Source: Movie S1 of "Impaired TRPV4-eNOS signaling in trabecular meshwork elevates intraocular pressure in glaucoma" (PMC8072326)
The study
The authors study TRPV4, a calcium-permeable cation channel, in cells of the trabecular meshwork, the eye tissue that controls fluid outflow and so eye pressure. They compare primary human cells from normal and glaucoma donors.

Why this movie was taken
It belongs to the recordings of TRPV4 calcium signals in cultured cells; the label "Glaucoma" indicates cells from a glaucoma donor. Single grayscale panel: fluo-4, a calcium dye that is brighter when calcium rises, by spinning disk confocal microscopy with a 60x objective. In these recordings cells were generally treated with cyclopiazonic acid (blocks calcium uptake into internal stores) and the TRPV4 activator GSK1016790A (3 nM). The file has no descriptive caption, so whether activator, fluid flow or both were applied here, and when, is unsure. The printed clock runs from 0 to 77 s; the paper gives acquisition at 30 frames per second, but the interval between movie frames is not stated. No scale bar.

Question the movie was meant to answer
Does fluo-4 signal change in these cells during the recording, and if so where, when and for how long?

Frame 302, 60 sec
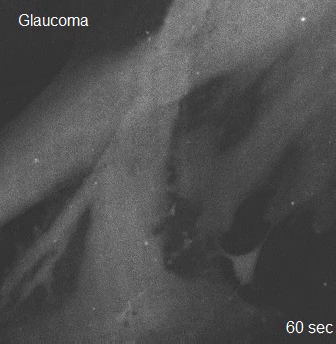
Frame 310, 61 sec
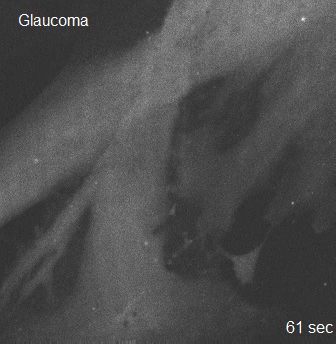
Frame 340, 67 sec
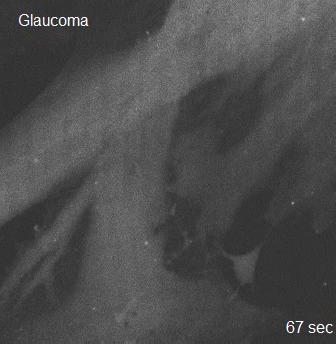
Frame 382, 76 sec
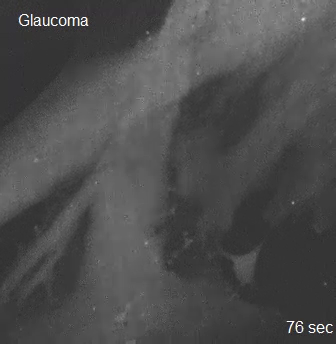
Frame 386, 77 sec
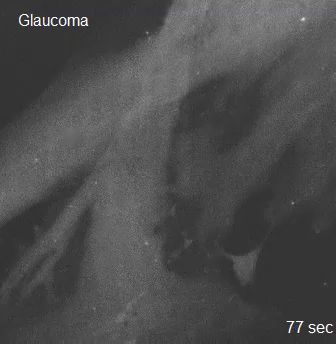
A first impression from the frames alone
A process tip lights abruptly at 63 s and decays over about ten seconds without spreading. Seen: the tip is faint at 61 s, bright at 63 s, and fades in place through 66-72 s. My notes from the closer frames put the rise at about 0.4 s to over three times the earlier signal, with half of the gain lost in about 5 s. The video is well detailed throughout, so this is neither a compression refresh nor the slow focus swing. Established: TRPV4 sparklets in endothelium last well under a second. Inference: this may be calcium trapped in a small compartment behind a thin neck and cleared slowly, especially if cyclopiazonic acid blocks SERCA. It could also be a longer-lived entry event, or a membrane tear that reseals. A dye-filled particle that sticks and bleaches is the main alternative. If it is calcium, the glaucoma cell keeps local entry in its processes while its body stays quiet.

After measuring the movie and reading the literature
A cell's side twig flashes, fades over seconds
In one cell from a glaucoma donor, the tip of one tiny side branch brightened more than threefold in about half a second and faded over about ten seconds while the cell body stayed quiet; it is most likely a single local calcium entry of a kind the paper already records, and the normal-donor movie holds a larger one that spreads.

The cause cannot be tested here: there is no blocker, zero-calcium or calcium-insensitive-dye recording, and there is one event at one tip. What was seen is nevertheless clear.

A short side branch leaves the outermost forked process of a glaucoma-donor cell. For 63 s its end is dim and steady. Over about half a second it brightens to 3.5 times its background-corrected baseline, then fades in place, losing half the gain in 5.2 s and staying above 20% of peak for 10.8 s. The light dies out along the stalk within about nine pixels; the parent process does not change. About 12% of the gain remains when the codec begins repeating pixels, so full recovery is unseen. It is the only sudden local brightening in this movie that passes a common threshold; the normal-donor movie has eight hits, some duplicate or uncertain.

What is it? The brightening falls on an existing structure, keeps one shape and grades into the stalk; nothing drifts in within the plane, and fixed specks keep 86-93% of their light while the tip falls to 19% of its gain. Against this, the lit centre is about 0.7 pixel from the resting centre, and a particle arriving from above cannot be excluded. The normal movie supplies one useful comparison: a process lights at a small spur at 52 s and brightens 3.5-4 times, spreading both ways. That behaves like calcium. It lasted 2.8 s at half maximum, the tip 6.0 s.

The first reader suggested calcium trapped behind a neck. The decay does not decide this: a straight line fits the later fall better than an exponential returning to baseline. Prolonged channel activity, store-operated entry or a resealing tear remain possible.

The source paper makes much of this ordinary. Fig. S5 presents both files as TRPV4 sparklet recordings in cyclopiazonic acid plus 3 nM GSK101 and mentions sites in tube-like structures, although no arrowheads are visible where I looked. Its traces include abrupt events lasting several seconds to about 10 s or more, so the contrast with sub-second endothelial sparklets does not carry over to these cells. Its glaucoma cells had reduced, not absent, activity. Outside the paper, local transients in thin processes are known through STIM1/TRPC1 and TrpML, the latter of similar length.

What is left is one confined, slow event in one twig tip. I rate calcium about 80% and TRPV4 about 60%; no disease difference follows.

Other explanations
1) Fluorescent particle that lands and then bleaches or leaves (about 12%). For: compact, single, centre slightly off the resting tip. Against: nothing drifts in over the eight frames before onset (largest residual 5.5, versus 16.7 at the tip at onset), though arrival from above the focal plane would be missed; the light grades into the stalk; from frames 318-325 to 360-370 four fixed specks keep 86-93% of their light and the tip keeps 19% of its gain, though a different particle could bleach faster. 2) Membrane tear that reseals (about 8%): also calcium; no dye loss is seen afterwards, but it is not excluded. 3) Non-TRPV4 entry, e.g. store-operated, since CPA empties stores (about 12%): precedent in growth-cone filopodia; in the paper blockers and zero calcium cut activity strongly but a few events remain under blocker. 4) Focus swing, tip movement or compression (under 3%): neighbouring structures do not step at frame 316. Within the main explanation, long channel activity versus slow clearance is undecided.

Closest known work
Nearest: PMC8072326 (opened; source), same movie, multi-second sparklets plotted and sparklets in tube-like structures stated; left as new is only this one event's site, confinement and time course. PMC3907062 (opened passages): calcium entry in growth-cone filopodia independent of the growth-cone centre, by STIM1/TRPC1; different cell and channel. PMC7721441 (opened passages): fly astrocyte fine-process transients through TrpML, half-maximum width 5.5 s, close to 6.0 s here; different cell, channel, sensor. PMC11213468 (opened passages): TRPV4 oscillations confined to the downstream end of endothelial cells, persisting in CPA; a cell end, not a twig. PMC7139994 (opened passages): quotes endothelial TRPV4 sparklets of 0.04-0.52 s; much shorter. PMC9008486 (opened passages): GSK101-evoked calcium fluctuations in TM cells; passages do not describe process tips. PMC8851476 (search listing only): retinal inter-pericyte nanotubes in glaucoma.

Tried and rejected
Codec refresh, focus step, in-plane drifting particle and bleaching at the rate of other specks were tested and did not fit. My earlier statement that the decay favours trapping was withdrawn after better fits, and an earlier figure of about 90% gain lost was corrected to 81% over frames 360-370. My first background box lay on cell material and was replaced. No earlier event of this size at the tip, but codec smoothing in about frames 73-286 could hide weaker ones. Two normal-movie hits are uncertain: frame 9 may be movement, and the frame 374 spots persist. Searches on trabecular filopodia and nanotubes gave no direct match. 'Local process entry is special to the glaucoma cell' was rejected: the normal movie shows it too.

